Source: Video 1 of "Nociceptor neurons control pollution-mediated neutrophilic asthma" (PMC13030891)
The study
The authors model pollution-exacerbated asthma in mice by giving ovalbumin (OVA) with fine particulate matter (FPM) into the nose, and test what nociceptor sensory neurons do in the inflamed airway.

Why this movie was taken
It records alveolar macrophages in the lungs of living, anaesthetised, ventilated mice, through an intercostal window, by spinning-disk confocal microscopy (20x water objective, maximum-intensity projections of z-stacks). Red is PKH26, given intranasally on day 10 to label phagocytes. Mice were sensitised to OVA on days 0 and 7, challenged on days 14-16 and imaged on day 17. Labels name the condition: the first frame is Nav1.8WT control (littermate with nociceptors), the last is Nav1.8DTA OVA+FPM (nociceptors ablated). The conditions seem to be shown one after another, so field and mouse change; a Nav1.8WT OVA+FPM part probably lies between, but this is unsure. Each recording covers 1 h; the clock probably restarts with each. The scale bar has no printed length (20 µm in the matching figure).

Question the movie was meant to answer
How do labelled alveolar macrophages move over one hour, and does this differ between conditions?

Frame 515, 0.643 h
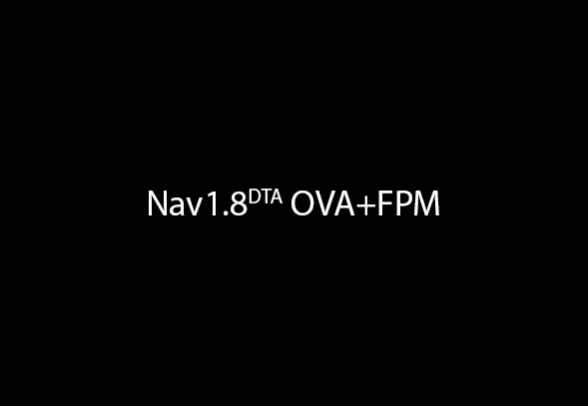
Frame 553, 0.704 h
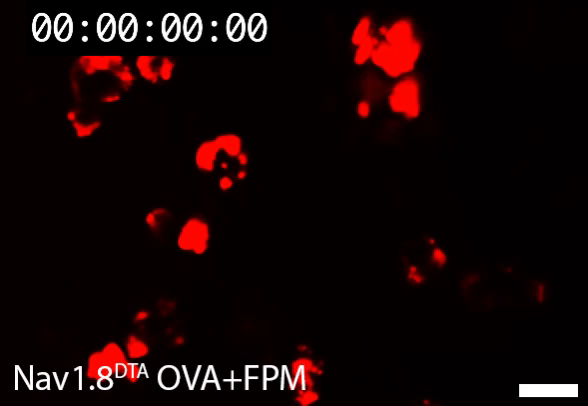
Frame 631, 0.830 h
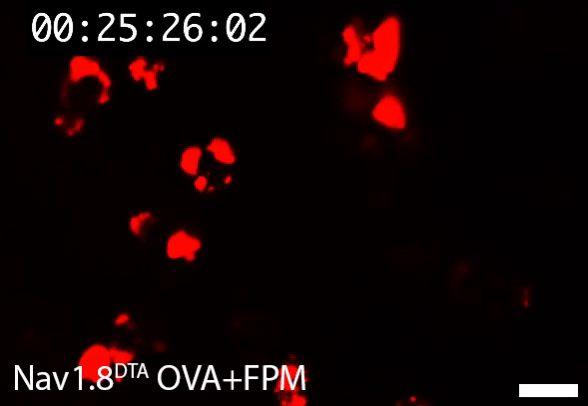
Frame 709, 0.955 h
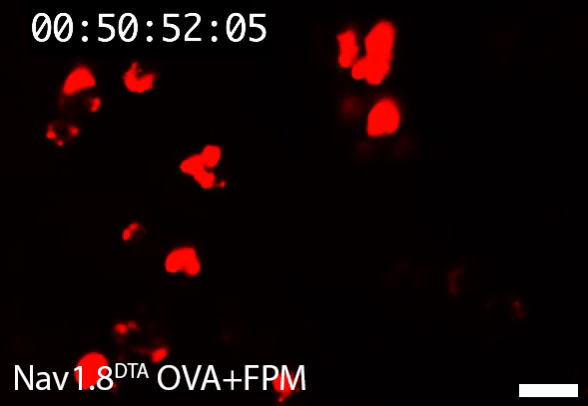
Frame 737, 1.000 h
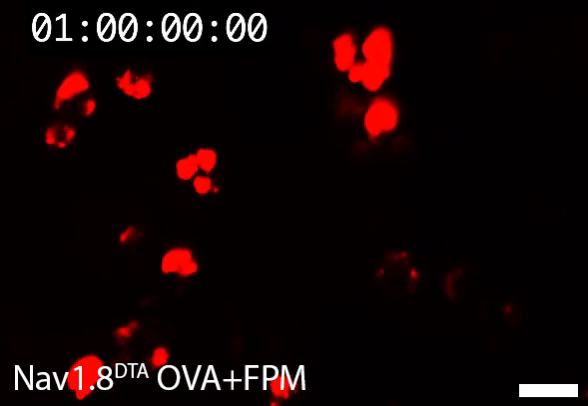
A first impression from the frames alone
A dye lobe leaves the side of a dense macrophage and appears across the adjoining ring: possible handover between cells. Seen: until about 25 min a lobe adjoins the dense cell. By 31 min the dense cell is smooth and round, the lobe is gone, and strands lie in the ring next to it. By 36 min two bright masses sit on the ring's far side, and later granules return to the near side. The notes read this as organelles crossing one broad cell. Inference: the lobe may instead have belonged to the dense cell and been passed to, or taken by, its neighbour, or a cell may have broken contact and crawled. Transfer would matter because PKH26 is assumed to mark the original phagocyte.

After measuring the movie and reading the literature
Dye lobe was already separate at the start
A blob of dye that seemed to pass from one lung macrophage to its neighbour was already apart from the first cell at the start of the recording, appeared to touch it for about 20 minutes, and then moved off with the neighbour, so no handover needs to be assumed, although the movie cannot show cell borders.

What cannot be tested comes first: without a membrane label or the raw z-stacks, cell borders are invisible, so ownership of the lobe is inferred. There is one event, in one mouse.

The reader saw a dye lobe beside a dense macrophage at 25 min, gone by 31 min, with dye appearing in the faint ring next door. That sequence is real: the lobe comes free at 29-30 min, becomes strands and gathers into two masses on the ring. But it was entered halfway.

In 12 of 12 frames over the first 6.6 min the lobe is a body apart from the dense cell; the brightest path between them dips to 11-35 against peaks of 255. It looks fused from about 8 to 28 min, then parts with a similar area (330 and 288 px before, 305 and 271 after).

Does it belong to the ring? The path from lobe to the ring's upper granule is brighter than the path to the dense cell in 9 of 13 early frames, but that arm is faint and loses the comparison just before contact. On release the link becomes clear, up to 104 against 7. I therefore put ring ownership at 75%, with a third small body joining the ring at 18%.

The dye budget gives no support for a handover but cannot exclude a small one. Ring plus lobe held 80-99k display units before contact and 77-101k just after release. Against my reading, it then rose to 133k while the dense cell fell about 4%; but it sank to 47k by the end with no contact, so focus, depth or clipping probably dominate. The dense cell is clipped and half under the caption.

Is such rearrangement ordinary? In the WT parts, yes by a crude score: dye distribution shifted by at least 0.30 within 8 min in 6 of 8 (control) and 5 of 9 (OVA+FPM) tracked footprints. In the ablated lung only 2 of 5 did so, and a neighbour-free ring there changed little (examples). So the comparison is not made within the same lung.

The paper tracks displacement and counts; its stills and author response images show no dye exchange. The nearest paper opened, PMC12594175, shows PKH26-labelled alveolar macrophages crawling; PMC9807907 already infers PKH26 uptake by dendritic cells in allergic lung. Video 2 shows neutrophils and cannot test this. Nothing supported remains as new.

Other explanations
1. The lobe is a third small cell or free body that met the dense cell and then joined, overlapped or was taken up by the ring cell: about 18%. For: the early arm is faint and not always brighter than the path to the dense cell, and no membrane is visible. Against: 7 of 7 frames at 559-571 favour the ring, and the later link is strong.

2. Handover of the lobe from dense cell to ring (the finding): about 4%. Against: lobe separate in 12 of 12 frames before contact, similar area after, no gain just after release. For: ring dye rose to 133k by frame 665 while the dense cell fell about 4%. The rise is far larger than the visible loss and reversed to 47k without contact, which fits focus, depth or clipping better, but a small exchange is not excluded because the dense cell is clipped and partly hidden.

3. Lobe and dense cell are one cell joined by undyed cytoplasm or hidden under the caption: about 3%. Against: near-background dip (11-16) at frames 563-569 and final departure with the ring.

4. Overlap in projection without touching: compatible with the best explanation for the contact phase; needs z-stacks. Focus change alone does not explain the coordinated sideways move.

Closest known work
Nearest: PMC12594175 (opened, passages): PKH26-labelled alveolar macrophages crawl within and between alveoli of live mouse lung. Same label and approach; it measures velocity after nanoparticle inhalation, and I read nothing there on dye lobes.

PMC9807907 (opened, passages): intranasal PKH26 in house-dust-mite-treated mice; dendritic cells transiently acquire the label, suggesting uptake of other labelled cells. Dye moving between cells in allergic lung is thus already inferred, by flow cytometry, not live contact.

PMC1368986 (opened, passages): PKH26 separates resident from newly recruited macrophages, the assumption the finding questions.

PMC12890529 (opened, passages): sessile alveolar macrophages in live lung; no macrophage-to-macrophage dye transfer in the passages read.

PMC4786427 (search opening only): macrophages acquire cytosol from other cells, with bacterial transfer.

Left as new: nothing that the evidence supports.

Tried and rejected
Automatic watershed of dense cell against lobe failed during contact: the lobe merged into the dense label at frames 577-641, so the apparent swap in a check's plot is an assignment error. Mid-contact saddles in a check (frames 589-637) and some values in its last table, where the component spilled into the background, are void. I rely on frames where the bodies are separate. A full dye budget for the dense cell was dropped: clipped, half hidden, drifting further under the caption. Automatic tracking of the ring cell itself was lost in a check, so its own rearrangement was not scored against the others. Drift smooth; no frame repeats at the event (only the first pair 553-555 is a still).

